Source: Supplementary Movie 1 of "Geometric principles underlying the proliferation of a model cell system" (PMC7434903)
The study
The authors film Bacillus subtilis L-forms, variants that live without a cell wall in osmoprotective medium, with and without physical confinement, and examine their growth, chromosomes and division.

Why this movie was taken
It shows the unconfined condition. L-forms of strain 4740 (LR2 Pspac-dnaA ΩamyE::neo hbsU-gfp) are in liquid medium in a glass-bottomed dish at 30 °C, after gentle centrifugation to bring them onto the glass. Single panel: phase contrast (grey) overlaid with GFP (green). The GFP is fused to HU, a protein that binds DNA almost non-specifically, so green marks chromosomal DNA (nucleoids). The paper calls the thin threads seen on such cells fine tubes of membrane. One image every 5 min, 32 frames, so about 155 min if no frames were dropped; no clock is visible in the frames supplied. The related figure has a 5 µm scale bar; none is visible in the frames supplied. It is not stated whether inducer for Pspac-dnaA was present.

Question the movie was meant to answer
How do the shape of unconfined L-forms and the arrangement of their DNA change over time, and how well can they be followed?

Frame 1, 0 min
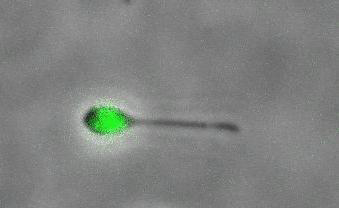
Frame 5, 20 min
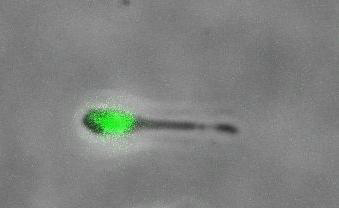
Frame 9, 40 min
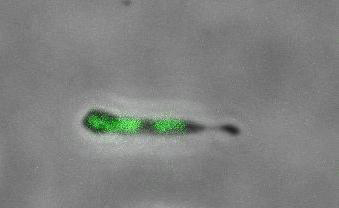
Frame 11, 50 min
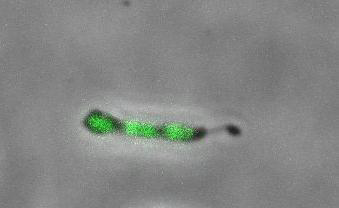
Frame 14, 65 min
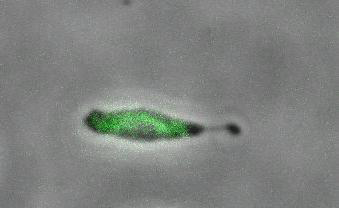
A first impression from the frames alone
Cytoplasm moves from the wide body into the narrow tube, opposite to the simple tension-driven direction. Seen: the body slims and the tube fattens until the cell is nearly a rod, with both ends fixed. Established: in a connected membrane under uniform positive tension, a narrow tube normally has higher capillary pressure and drains into a wider body. Inference: tension was probably low, with bending elasticity and surplus area favouring a cylinder, or the body was squeezed, or membrane area was added. A rod also needs more area than an ovoid of equal volume, so some area must come from the tube, hidden folds or synthesis. The notes call this a flow of existing material but do not address its direction. The later rounding into lobes may then mark a change in tension or in area-to-volume ratio.

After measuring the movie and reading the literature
Growing wall-less bacterium fills its membrane tube
In the one cell filmed, a wall-less bacterium's thin membrane tube swells into a thick rod over about 40 minutes and DNA then moves into it; the authors already describe this filling, and the forces behind it were not measured.

What cannot be settled comes first: tension, depth and membrane synthesis cannot be measured here, and the event is seen in one cell in one movie. None of the three other movies opened contains a suitable free tube.

What is seen is clear. An ovoid wall-less cell has a thin attached tube. Over 40 minutes the tube doubles in apparent width, from 0.43 to 0.87 µm, while both outer ends stay within a few pixels. The HU-GFP signal beyond the body rises from about 5% to 52%. The far part of the tube widens by nearly half before appreciable DNA signal arrives, so DNA is not needed locally to open it.

The description 'body slims until the cell is nearly a rod' goes too far. The rear bulb narrows only slightly; the shoulder facing the tube narrows most. By outline, assuming round cross-sections, the body loses about 15% of its volume and the tube gains about three times that loss. Total volume is 17-32% higher at 35-45 minutes, depending on edge and blur treatment. Three results weaken this budget: the body's integrated phase darkness does not fall, total volume dips in frames 11-12, and frame 13 gives an impossible jump. During the first 30 minutes outline loss and gain nearly balance. The safest statement is movement of contents with probable growth.

Is the direction surprising? A narrow tube under tension empties into a sphere only if bending is negligible and the tube radius is below half the sphere's. For a 0.4 µm tube with an assumed bending modulus of 20 kT, bending wins below about 2e-6 N/m. After about 30 minutes the blur-corrected tube is wide enough for the capillary argument no longer to apply. The cell also has surplus membrane from the start: reduced volume is about 0.5, where a sphere is 1. Low tension with surplus membrane is thus plausible, not shown.

The neck near the tip gets fainter while the body-side tube fills, and the tip compartment rounds up. Its volume does not increase, so this is not evidence of flow in the opposite direction.

The authors already wrote that the tube 'filled up with cytoplasm and DNA as the cell grew', and Fig. 1a shows this cell. The Supplementary Information contains nothing further on it. Listeria L-forms already show transfer through membrane tubes. The event is real and already reported; its mechanical reading remains untested.

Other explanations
1. Transfer of existing material at constant volume: fits frames 1-7 (body -0.82, tube +0.96 µm3) and the low totals in frames 11-12 leave it open; against it, totals in frames 8-10 are 17-32% higher depending on edge and blur treatment, and body phase darkness does not fall. About 15%.
2. Body elongated in depth at first, then settling into plane, so part of the change is projection: compact saturated GFP that later spreads would allow it. Against: ends fixed, and the in-plane tube itself widens. No z-stack to test. About 10%.
3. Tube already wide but out of focus: below 5%. Initial width is close to the blur limit and a background speck keeps similar contrast (24-31 grey levels, frames 1-12). The frame 3-4 jump in tube darkness (11.4k to 18.5k) could include a small height change.
4. DNA pushing the tube open: about 5%. Against: the far tube widens with at most 2.3% of peak GFP present. For: DNA could still push cytoplasm ahead of it.
5. Squeezing of the body by an outside force: no sign, not testable.

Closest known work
Nearest: PMC7434903 (source, opened): same cell, same event, stated in words and linked to growth. Left as new: only rough widths, volumes and areas for one cell, the finding that widening precedes DNA, and a scaling argument about pressure.
PMC5123018 (Listeria L-forms; passages read): cytoplasmic continuity and transfer through membrane tubes shown by bleaching. Differs: tubes as conduits; no tube widening to rod size in the passages read.
PMC4244569 (Mercier et al. 2014; passages read): blebbing and tubulation depend on excess membrane synthesis. Differs: no measurement of tube filling seen.
PMC9961397 (simulation; passages read): lipid added to both leaflets elongates a vesicle into a tube. Differs: no pre-existing thin tube.
PMC12113545, PMC3211838: search results only, not opened.

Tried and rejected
- That the tube settles at exactly half the bulb width (equal curvature under uniform tension): raw ratio about 0.5, but about 0.6 after blur correction; dropped.
- Total GFP as a DNA budget: saturated early, varying between about 103k and 150k; only position used.
- Frames 13-14 volumes: segmentation fails on a flattened, bright-centred cell.
- Body shrinkage by integrated phase darkness: not supported.
- Volume flow from neck into tip: not supported.
- Same event in Movies 2, 3 and 12: no suitable tube.

